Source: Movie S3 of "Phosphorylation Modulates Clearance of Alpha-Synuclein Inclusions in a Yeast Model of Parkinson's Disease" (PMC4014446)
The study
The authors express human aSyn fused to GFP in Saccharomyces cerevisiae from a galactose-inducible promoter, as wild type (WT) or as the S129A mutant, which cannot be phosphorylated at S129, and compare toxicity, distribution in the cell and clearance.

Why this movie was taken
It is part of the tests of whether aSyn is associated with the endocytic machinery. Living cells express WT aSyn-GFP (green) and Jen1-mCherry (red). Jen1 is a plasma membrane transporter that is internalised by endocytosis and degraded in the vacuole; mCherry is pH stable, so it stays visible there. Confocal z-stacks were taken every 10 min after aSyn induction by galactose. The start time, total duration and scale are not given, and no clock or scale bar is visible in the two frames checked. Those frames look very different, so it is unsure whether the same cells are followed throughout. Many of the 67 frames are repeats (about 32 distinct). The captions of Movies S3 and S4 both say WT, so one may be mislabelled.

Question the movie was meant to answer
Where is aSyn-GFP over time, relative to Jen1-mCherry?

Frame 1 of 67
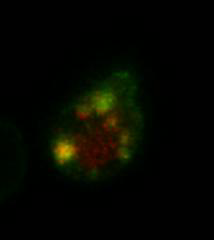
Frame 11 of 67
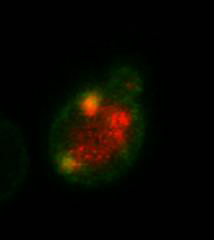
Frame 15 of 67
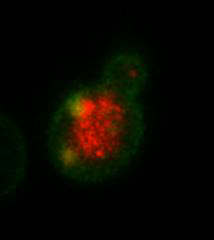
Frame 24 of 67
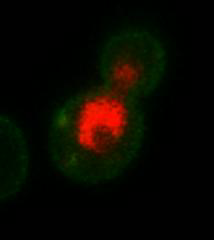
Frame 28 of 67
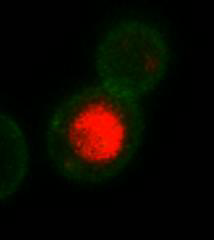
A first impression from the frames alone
Several aSyn foci change in the same order, from aSyn-rich to mixed to Jen1-rich, while one focus does not. Frames: the early bud focus is mainly aSyn (4-6), mixed (8-10), then a small Jen1 spot (11-15). The bud-facing focus goes from aSyn-rich beside Jen1-rich (1) to mixed (8) to Jen1-dominated (10-11). The flank row carrying both proteins is followed by a Jen1 patch without clear aSyn (10-11). The opposite focus stays mixed or aSyn-rich and fades. Known: endosomes and Golgi cisternae exchange their peripheral proteins as they mature. Inference: aSyn may bind an early membrane identity and leave as cargo advances, so foci could be stages rather than one fixed type. Merging of neighbours, focal drift and acid quenching are alternatives.

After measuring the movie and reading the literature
Shared synuclein-to-cargo order in yeast spots not upheld
In one yeast cell a synuclein spot gains the red cargo protein without losing synuclein and later turns green again, so the proposed one-way change, with synuclein leaving as cargo arrives, was seen in none of the two spots that could be followed.

The test the claim needs is single-focus tracking in 3D at short intervals, with a stage marker and a pH-stable aSyn tag. None is available: these are 2D renderings, probably about 20 minutes apart (inferred by matching the published stills). What can be asked is whether foci show a common one-way order.

They do not, where they can be followed. Of four named objects in one cell, two are followable, and 0 of 2 go one way from aSyn-rich to Jen1-rich through frame 24. The lower focus stays mixed and fades, as reported. The bud-facing focus does redden, ln(Jen1/aSyn) from -0.43 to 0.66 by frame 9, but its green is 126 at the start and 124 at the end; it then reads -0.63 at frame 20 and -0.86 at frame 24. The link across frames 15-20 is uncertain, as the centre moves 12-17 pixels per step. Bud spots are faint and displaced between images. The flank red patch lacks clear green, as the reader said, but borders or joins vacuolar red with green spots nearby.

My first explanation for the reddening was merging with the visible neighbour. A direct test went against that: the integrated red of the whole group rises about four- to nine-fold, depending on threshold, while integrated green is unchanged. Jen1 is therefore added, by delivery, by material from another plane, or by focus; I cannot tell which. From frames 13-17 the filling vacuole abuts or overlaps the spot, and by frame 20 a green body lies outside it. Bleaching and clipping do not explain the rise.

Movie S4 gives partial evidence the other way. Its two long tracks are mixed from the start, with no aSyn-rich stage, and stay so until about frame 71. They then lose green (198 to 28 and 135 to 22) and become red, but as saturated red fills the cell, which vacuolar entry, quenching, cell death or overlap would also give. It is one cell, probably S129A. S1 and S2 lack Jen1.

The source shows this cell in Figure 9B and describes colocalisation, clustering and occasional vacuolar entry. Figure S8 puts aSyn with both early and late Rab markers. The nearest other opened papers report aSyn in Rab5 and Rab7 compartments and PI3P dependence, not this exchange.

Conclusion: the colours are there, the shared order is not shown, and aSyn departure as cargo arrives is contradicted in the one focus that reddens. Ordinary mixed clusters beside a filling vacuole remain most likely, about 65%; mechanism untested.

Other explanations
(1) aSyn leaves early membrane as cargo advances (the reader's). FOR: ratio rises f1-f9; flank red patch; bud colour sequence; both long S4 tracks end red with green loss. AGAINST: 0 of 2 followed S3 foci lose aSyn as Jen1 rises; upper reverses; S4 endpoint coincides with cell-wide, saturated red. About 8%.
(2) True Jen1 delivery into one aSyn-positive cluster, then Jen1 handed to the vacuole with aSyn remaining. FOR: integrated red up 4-9 fold at constant green, later green remnant. AGAINST: one object, identity gap f15-f20, no z. About 15%.
(3) Acid quenching or vacuolar entry. FOR: S4 left focus green 198 to 28 and right 135 to 22 (f71-f81) while red stays high or saturated; flank patch. AGAINST for the upper S3 focus: green persists while red falls. About 7% as main cause in S3; likely contributor in S4, where cell death or loss of focus also fits.
(4) Focus change between stacks. FOR: both foci brighten in both channels at f7. It does not explain upper red rising alone, but an out-of-plane red body could. About 5% alone.
(5) Bleaching: neighbour green rises 5.7 to 16.6, mother rim stable. Rejected. (6) Clipping: 0-1 saturated px through f8, 42 at f9; not the cause of the rise.

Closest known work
Nearest: PMC4014446 (source, opened): same cell, colocalised foci lost beside or into the vacuole; it does not measure the ratio. Left as new here: only the measured red gain at constant green followed by a green remnant, in one focus. PMC6090819 (opened, passages): externally added aSyn in H4 cells partly colocalises with Rab4A, Rab5A and Rab7 en route to lysosomes; mammalian, no exchange with cargo shown. PMC12514572 (opened, passages): PI3P kinases affect yeast aSyn-GFP localisation; no time-resolved cargo exchange. PMC7239660 and PMC8635980 (search openings only, not opened): Rab5-Rab7 conversion and endosome maturation assay, no aSyn.

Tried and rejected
Conservative in-plane merging as sole cause of the red rise: tested and rejected (my first version leaned on it). Lower focus as comparison in the same test: red 23267 to 15271, green 28543 to 19147 (f1-f9), no gain. Outward half-aperture gives the same rise and reversal. Ring correlation r=0.80 upper, 0.86 lower: does not discriminate, not used as support. Aperture jitter, duplicates and saturation, bleaching. S4 linked tracks: left 0.51 (f17) to 0.24 (f71), then 1.46-2.18 (f79-f81); right 0.66 (f41) to 0.32 (f71), then 1.79-1.94 (f79-f81); first 0.48 to 0.69 (f1-f7), then lost. The steps reach 16 px, so these links are also uncertain. Fig 9B timing was matched by eye only.

